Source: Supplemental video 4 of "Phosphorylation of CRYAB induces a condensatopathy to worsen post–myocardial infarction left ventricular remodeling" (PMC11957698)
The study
The authors study CRYAB (αB-crystallin), a chaperone protein abundant in heart muscle cells, and how its physical state in cells relates to heart disease. Part of the work uses the optoDroplet assay in cultured cells: a protein or protein segment is fused to mCherry and to Cry2, a plant protein that responds to blue light.

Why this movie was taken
It belongs to a set testing full-length CRYAB and its separate parts (N-terminus, α-crystallin domain, C-terminus). From the order in the text this is probably the N-terminus construct, but the caption does not say so; which domain is unsure. Live HEK293A cells were imaged by confocal microscopy at 37°C, 24 hours after transfection. Red is mCherry, showing where the fusion protein is (561 nm); a 488 nm laser activates Cry2. Single panel. Assay images in the paper cover 0 to 300 s of light activation; no clock is printed and this file's frame interval is not given. Scale bar 10 µm.

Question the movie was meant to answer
Does the distribution of the red fusion protein in the cell change during blue-light exposure, and if so how, where and when?

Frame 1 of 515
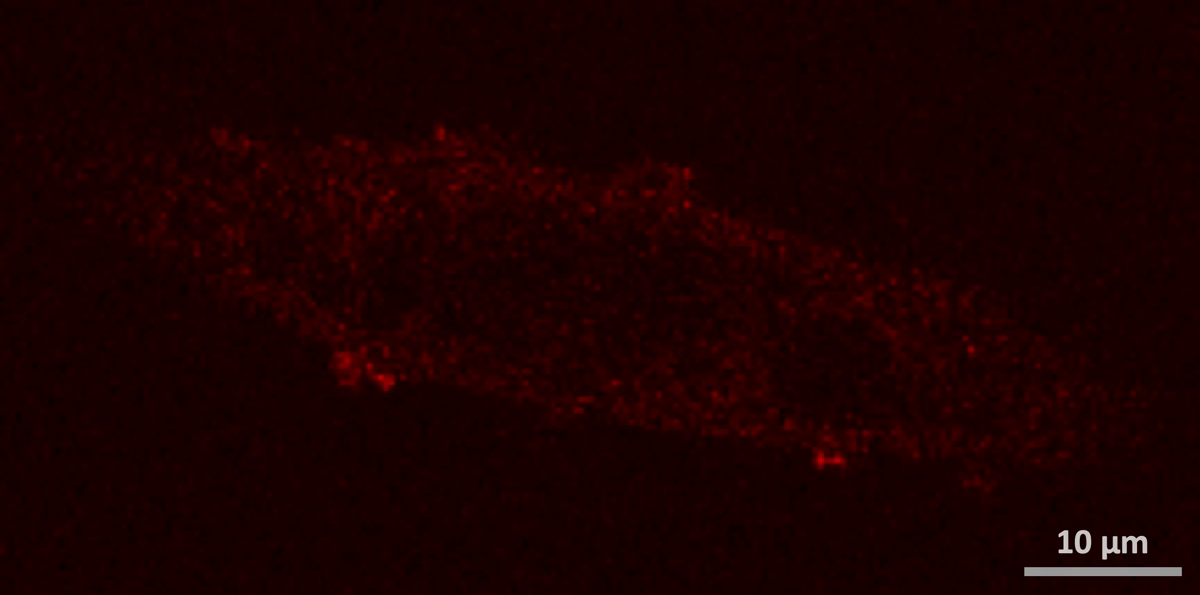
A single HEK293A cell, stretched to roughly 60-65 µm, is expressing a fusion of mCherry, Cry2 and a stretch of CRYAB, probably the N-terminal region, though the caption does not confirm it. CRYAB is a small heat-shock protein that holds unfolding clients in large, dynamic oligomers; in other work its flexible N-terminus helps build these higher-order assemblies around dimers of the α-crystallin domain. Cry2 serves as the switch: blue light excites its flavin and makes it self-associate, raising the fusion's valency within seconds, and it relaxes over minutes in the dark. Cry2 alone clusters weakly at modest expression, so ready droplet formation would suggest that the attached CRYAB segment adds its own weak, multivalent contacts.

At this starting point the fusion is mostly dispersed. The mCherry signal is faint and grainy throughout the cytoplasm, and single-pixel specks at this level are mostly detector noise, not assemblies. The fusion looks sparser in the cell's middle, possibly the nucleus, but no nuclear marker confirms that. A few brighter patches already sit along the cell margin; they could be membrane folds, thicker ruffles or pre-existing aggregates, so they should not be counted as light-induced droplets. No rounded condensates are evident inside the cell.

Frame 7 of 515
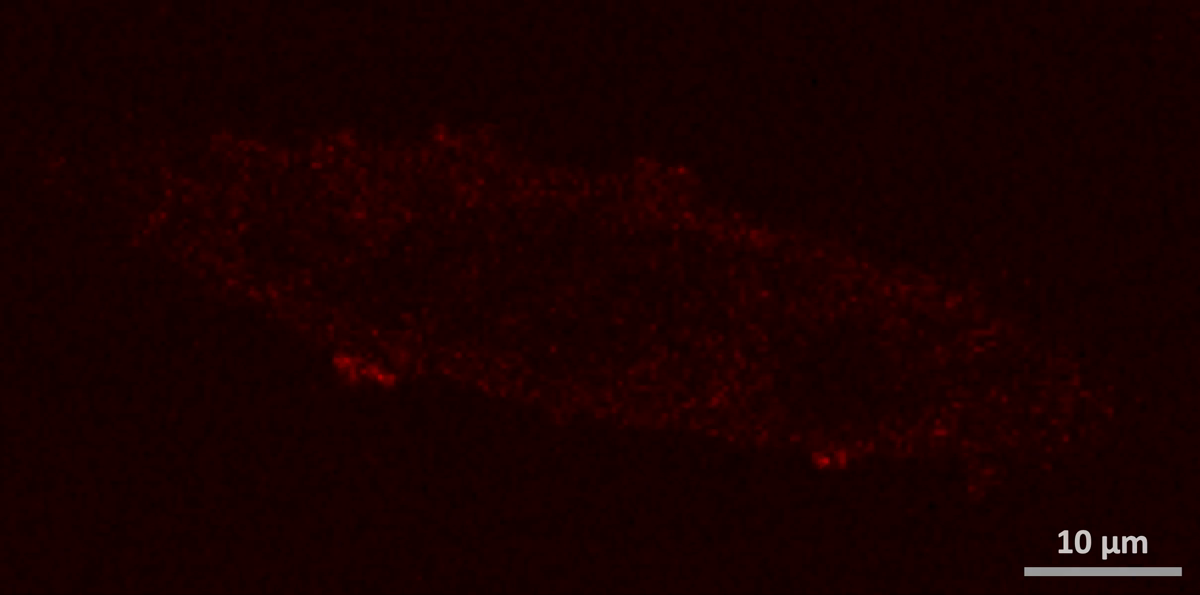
The fusion protein is still dispersed, with no detectable condensation yet. The cytoplasmic mCherry signal remains a faint grain, and its specks do not keep their places from one scan to the next, as expected for detector noise over freely diffusing molecules or small oligomers rather than stable droplets. The patches on the lower cell margin do persist at the same sites with only slight reshaping, so they are real, pre-existing accumulations or folds of the cell edge, and they have not recruited visibly more fusion protein.

The cytoplasm looks slightly dimmer, but no new puncta account for the lost signal, so bleaching or scan-to-scan variation is likelier than depletion into a dense phase. If blue light is already on, Cry2 may be forming oligomers too small to resolve. This interval probably covers only one or so new scans, too little to judge whether the CRYAB segment can drive condensation.

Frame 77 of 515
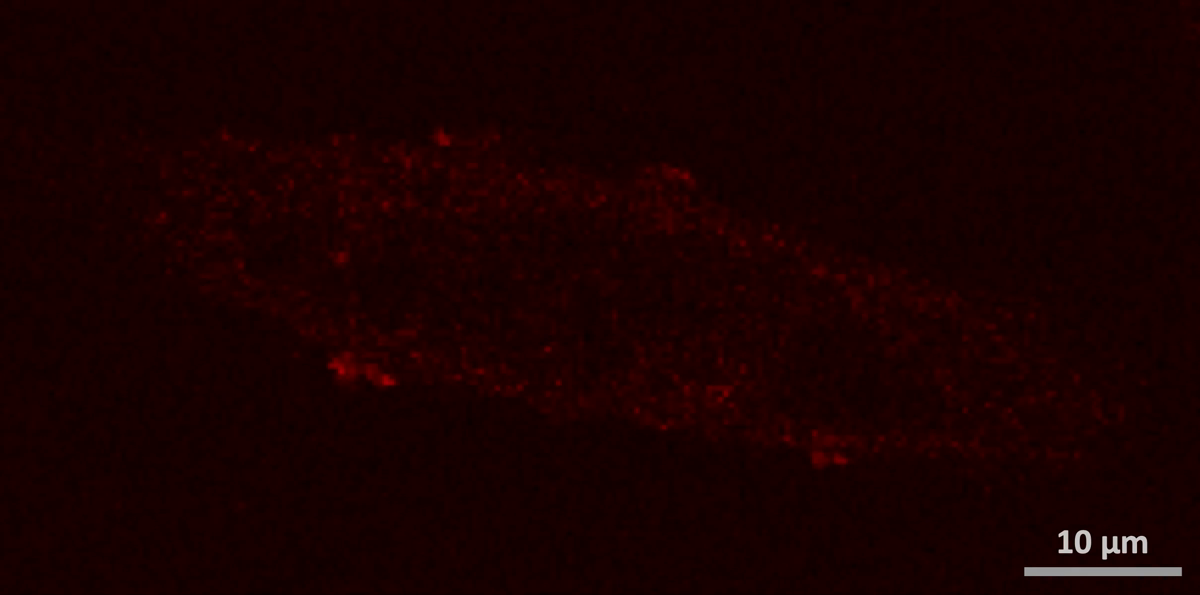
The fusion protein stays dispersed, with no sign of condensation. The mCherry grain in the cytoplasm still reshuffles from scan to scan, and no speck persists or grows as a droplet should. A slightly brighter spot has appeared in the cytoplasm toward the cell's left end, but only in this latest scan, so it can't yet be called a condensate. The margin patches flicker in shape but keep their places without steady growth, so they are not acting as seeds.

The fusion's sparser central zone has persisted throughout, so the protein is really depleted there, probably by partial exclusion from the nucleus. A smaller, roundish dim area toward the right end also recurs, perhaps a vacuole or other organelle.

If the movie spans about 300 s, roughly 45 s have passed. Cry2 normally oligomerises within seconds, so if blue light is on, the likely reading is that this segment's contacts, at such low expression, remain below the condensation threshold.

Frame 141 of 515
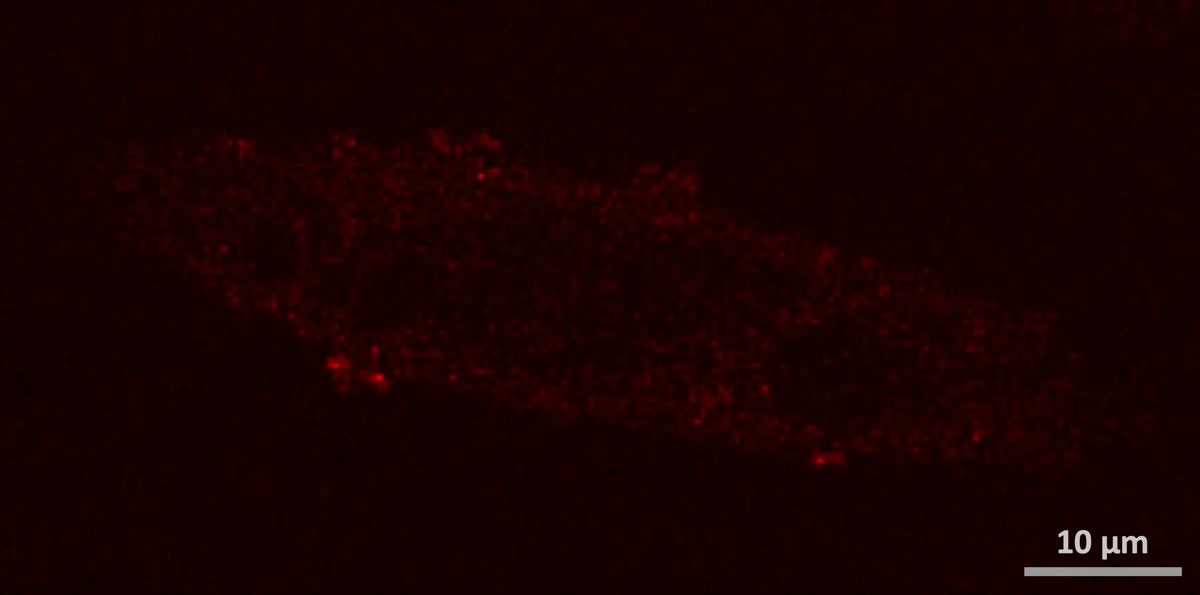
The fusion protein remains dispersed, and no confirmed condensates form. The brighter cytoplasmic spot noted earlier near the left end was gone by the next scans, so it was noise or a passing particle rather than a nascent droplet. Bright points are now visible just inside the upper margin and beside the dim, vacuole-like area; they are equally new and unconfirmed.

The patches on the cell edge keep their sites. The lower one now looks split into two lobes, but it has changed outline repeatedly without steadily gaining mCherry, which fits a moving membrane fold or loosely held aggregate better than droplet growth. The cell's left tip becomes fainter rather than spreading, though its signal is close to background.

The central zone stays poor in fusion, and the surrounding cytoplasm shows no progressive depletion. If the movie covers about 300 s, some 80 s have passed, ample for Cry2 to oligomerise if it is activated. Small oligomers below resolution remain possible, but continued dispersal strengthens the reading that this segment, at this low expression, is not condensing.

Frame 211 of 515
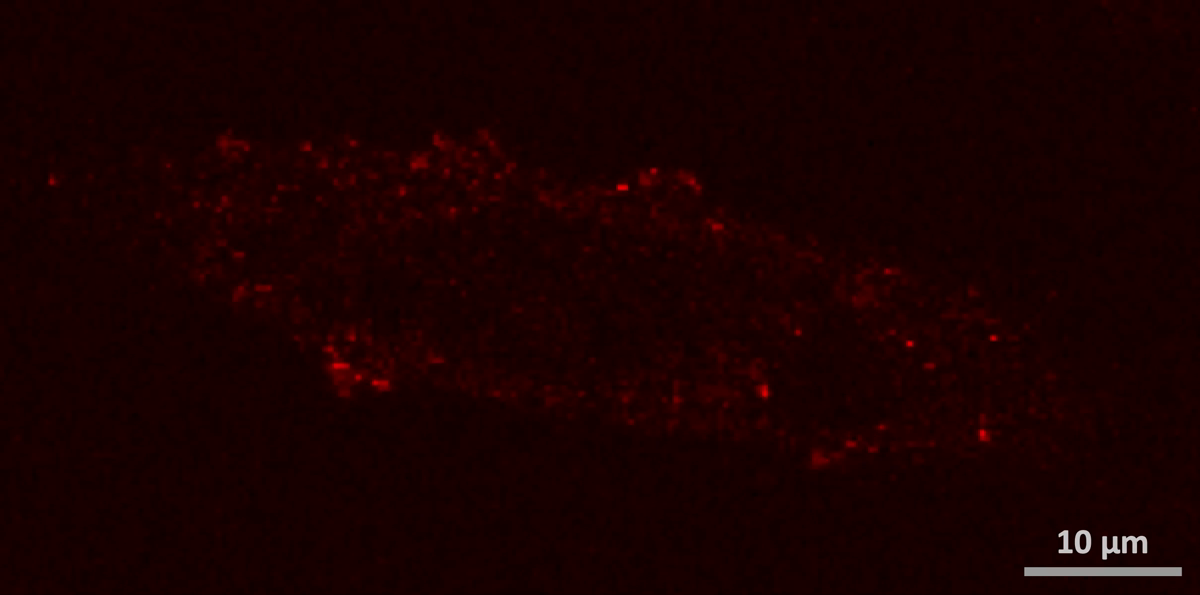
The fusion protein is now starting to gather into small assemblies, so my reading that this segment stays uncondensed was premature. From about frame 160, compact mCherry puncta of roughly half a micrometre or less stand out from the grain, rising from one or two bright points per scan to between ten and twenty. Many last only one scan, but one beside the dim, vacuole-like area is present in every scan since, and others recur along the upper margin and just above the lower patch, where one fades by the latest scan. That persistence argues against noise.

The puncta are confined to the cytoplasm and cell edge, while the fusion-poor centre has none. The dispersed signal between them drops slightly, yet the cell's total mCherry does not fall, which fits recruitment better than bleaching.

If the movie spans 300 s, onset came near 90-95 s, much later than Cry2 activation should take. Probably Cry2 oligomers slowly nucleate and grow through weak CRYAB contacts near threshold; in other cells the speed and extent of Cry2 clustering depend on its concentration (PMC5482817). Clustering by Cry2 alone, or capture in moving vesicles, remains possible; no fusion between puncta is visible to show that they are liquid.

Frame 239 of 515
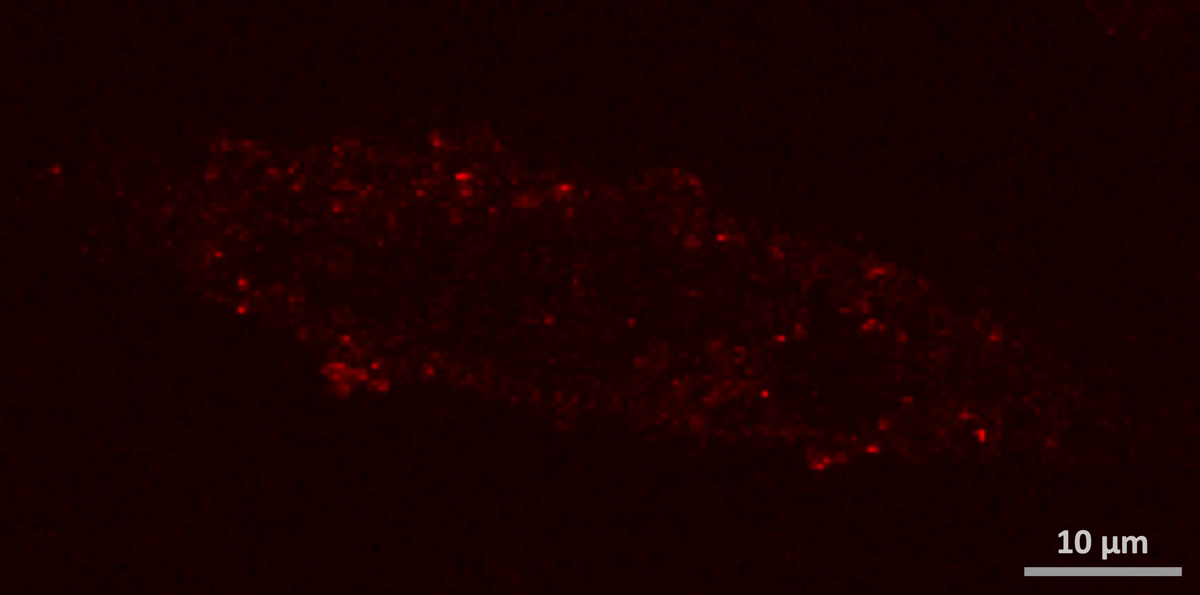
The fusion protein keeps assembling into small puncta, and some now clearly outlast single scans. One beside the vacuole-like area and one near the right tip hold their sites throughout, moving by no more than about a micrometre. These are therefore lasting assemblies with slow or tethered movement, not freely diffusing molecules. Others turn over: a punctum at the upper margin fades midway, while a brighter one appears nearby in the cytoplasm, lasts into the next scan and becomes less compact. Another, beyond the visible left tip and probably in a thin, dim protrusion, blurs away and then returns within 1 µm of its first site. Such losses could reflect disassembly or movement out of the confocal plane.

Two faint points also recur in the fusion-poor centre, so my statement that it has none may need revising; they could lie in the nucleus or in cytoplasm above or below it.

The persistent puncta do not grow steadily, and no merging is visible. At about 140 s, if the movie spans 300 s, this fits many small, near-threshold clusters limited by scarce protein, probably built by Cry2 with CRYAB contacts. Vesicle association remains possible.

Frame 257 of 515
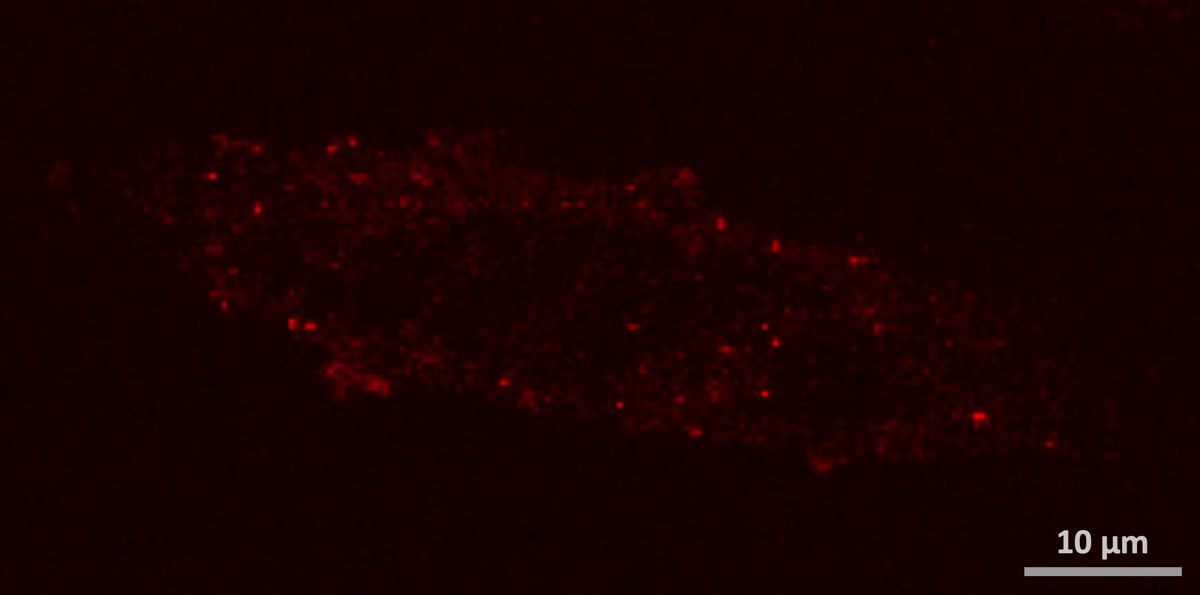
The fusion protein keeps cycling through small cytoplasmic clusters, and near the right tip two of them may have coalesced. Two puncta there, about 1.5 µm apart, sit closer in successive scans until a single, brighter and wider punctum remains. That would be the first hint of liquid-like contact, but with only three new scans, one partner leaving the focal plane would look the same.

Elsewhere behaviour is mixed. The punctum beside the vacuole-like area has not moved, and another on the upper margin holds its place, so some assemblies are probably tethered or caught in dense cytoplasm. The bright upper-left cluster sharpened, then vanished, while a new pair appeared on the left edge above the lower patch. One of the faint central points is visible again near its old site, supporting a real assembly there, though its compartment is still unknown.

Most puncta stay near the resolution limit and the grain between them persists, so condensation remains limited, probably near threshold.

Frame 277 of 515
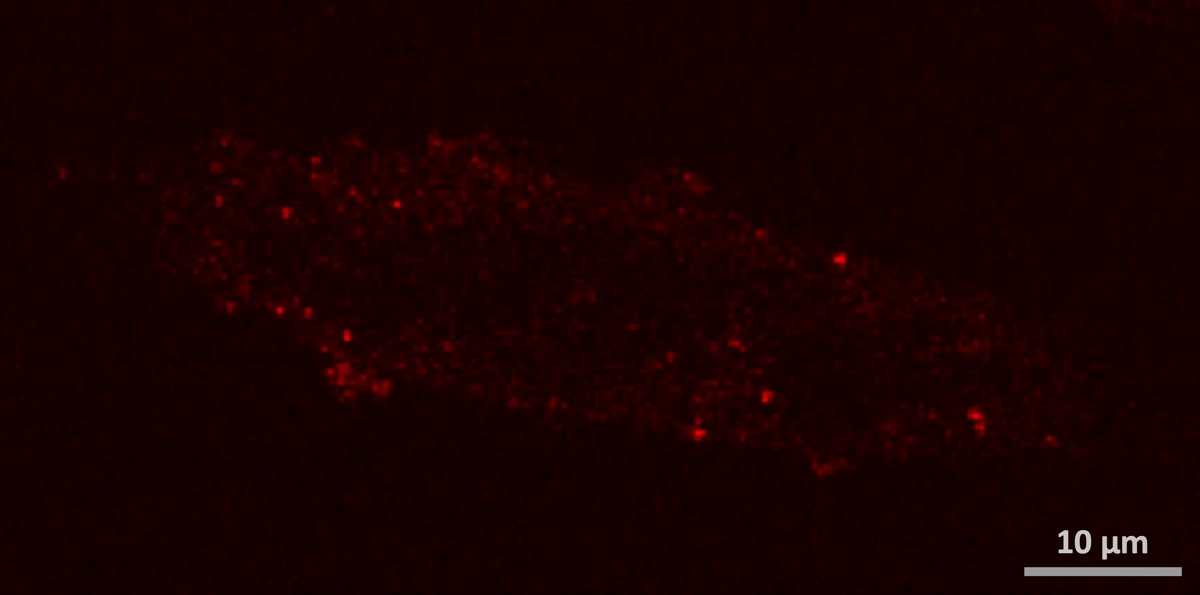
The fusion protein is now building up in a few fixed assemblies while smaller ones continue to turn over. The brightest lies on the upper right margin, where a weak punctum has become a strong, compact one in the last two scans. Another on the lower margin, below the vacuole-like area, stays in place and becomes brighter and larger over the same scans. The stationary punctum beside that area also brightens in the latest scan, but focus could explain that single rise. Continued recruitment by activated Cry2, helped by CRYAB contacts, is a likely cause.

The possible coalescence near the right tip should be withdrawn: two puncta are resolved there again, then lie almost touching without rounding into one. They may be docked, gel-like clusters, or cargo on neighbouring vesicles.

Puncta persist along the left edge above the lower patch, but their number and spacing change, whereas a bright one higher on that edge disappears. The centre remains poor in fusion and grain persists throughout the cytoplasm, so condensation is still partial at about 160 s, if the movie spans 300 s.

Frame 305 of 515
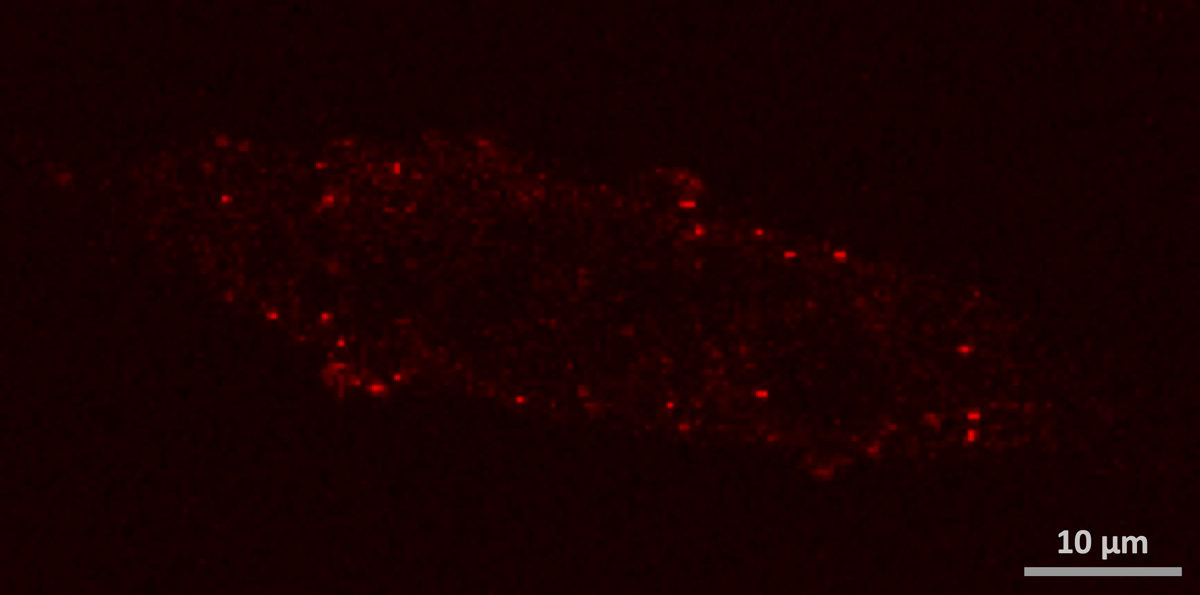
The fusion protein is forming more persistent small clusters, now spread through most of the cytoplasm around the fusion-poor centre. On the upper right margin, one dominant punctum has become a row of several; their number and spacing vary between scans, but the outermost stays near its site. Near the right tip, the two puncta that nearly touched have separated to just over 1 µm and stay distinct, while a third above them persists over the latest three scans. Contact without merging fits gel-like clusters or separate vesicles better than readily fusing liquid droplets.

The lower-margin assembly dims, rebrightens and then nearly disappears, so the steady build-up I inferred earlier is not supported there; focus or disassembly could explain it. The punctum beside the vacuole-like area holds its place without lasting growth.

Many clusters line the cell edge, but largely because the cytoplasm there is a narrow rim around the centre: just over half of them lie within 2 µm of the edge, as does 45% of the cytoplasm. Any cortical tethering is therefore a property of single clusters, not a clear bias of the whole set. Activated Cry2 is probably still recruiting fusion, perhaps with CRYAB contacts helping. The centre remains sparse at about 180 s, if the movie spans 300 s.

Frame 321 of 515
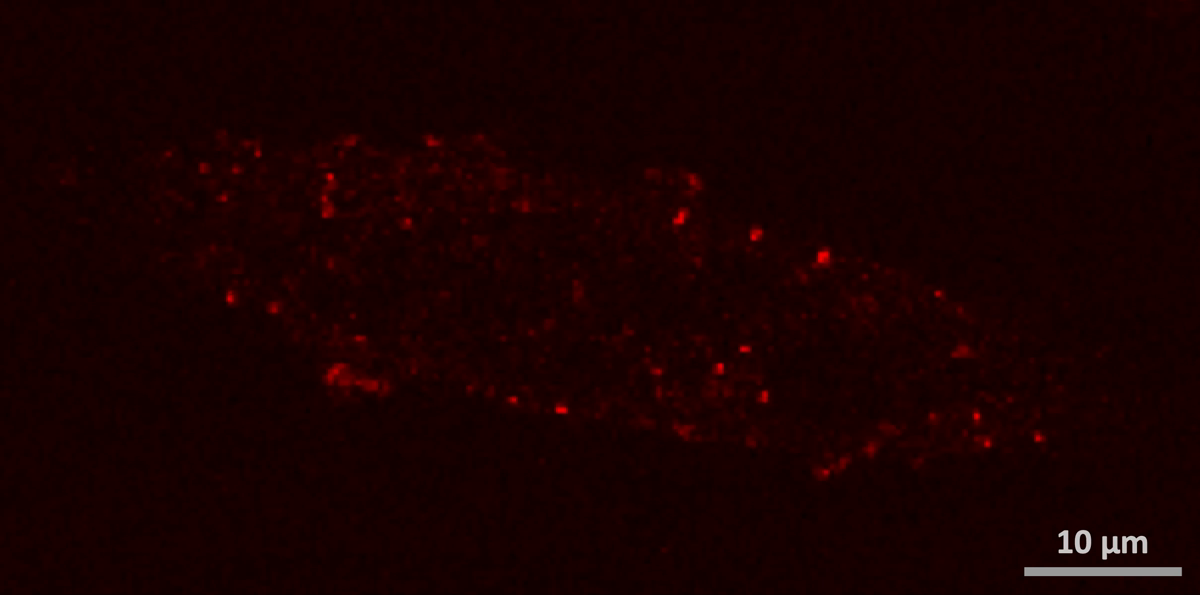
The fusion protein is redistributing among its clusters, with one peripheral assembly possibly gaining material. On the upper right margin, the outermost punctum is broader and brighter in both new scans, while its nearest neighbour has gone from the row. Merging would explain this, but so would recruitment of dispersed fusion, or a focus change; no contact between the two was caught.

Elsewhere the clusters stay separate. The right-tip pair has drifted to almost 2 µm apart, and a third punctum has brightened beyond it. The punctum beside the vacuole-like area keeps its site but is dimmer, while two new ones sit in the nearby cytoplasm. A lower-margin punctum appears and shifts by just over 1 µm between scans, so it may be mobile, perhaps on a vesicle, if it is the same particle.

With only two new scans, the best reading remains many small, Cry2-driven clusters near threshold, probably aided by CRYAB contacts. The dispersed grain persists.

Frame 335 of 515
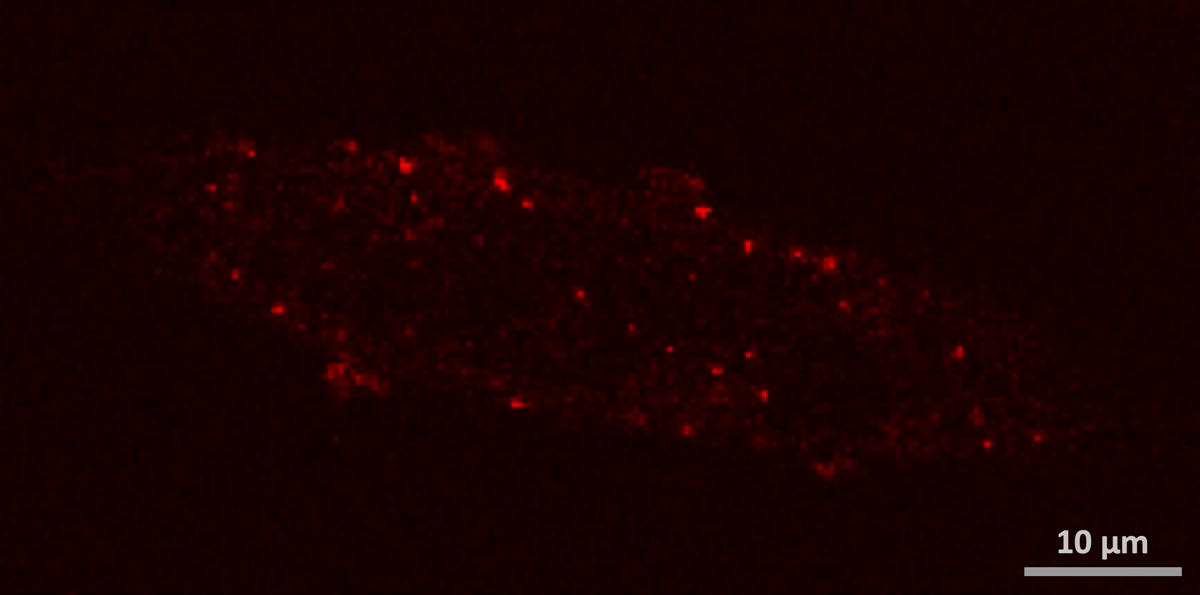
The fusion protein is settling into longer-lived small clusters, now including in the cell's centre. A faint, diffuse accumulation there stays in place through both new scans and then sharpens into a compact punctum, while a smaller one between it and the vacuole-like area also lasts through both. Real assemblies therefore form in or over the fusion-poor zone, though whether they are nuclear is still unknown. On the upper margin, a blurred accumulation likewise becomes compact beside a neighbour that keeps its site. Local Cry2-driven condensation would produce this sharpening, as would drift into focus.

The two puncta near the vacuole-like area's stationary one have persisted, so probably all three are tethered. The outermost upper-right punctum stops growing, and neighbours reappear in its row, which weakens my suggestion of a merger. On the lower margin, two puncta lie closer, then only one remains, without an obvious gain in mCherry, so loss or defocus is likelier than fusion. Clusters seem to accumulate without readily coalescing.

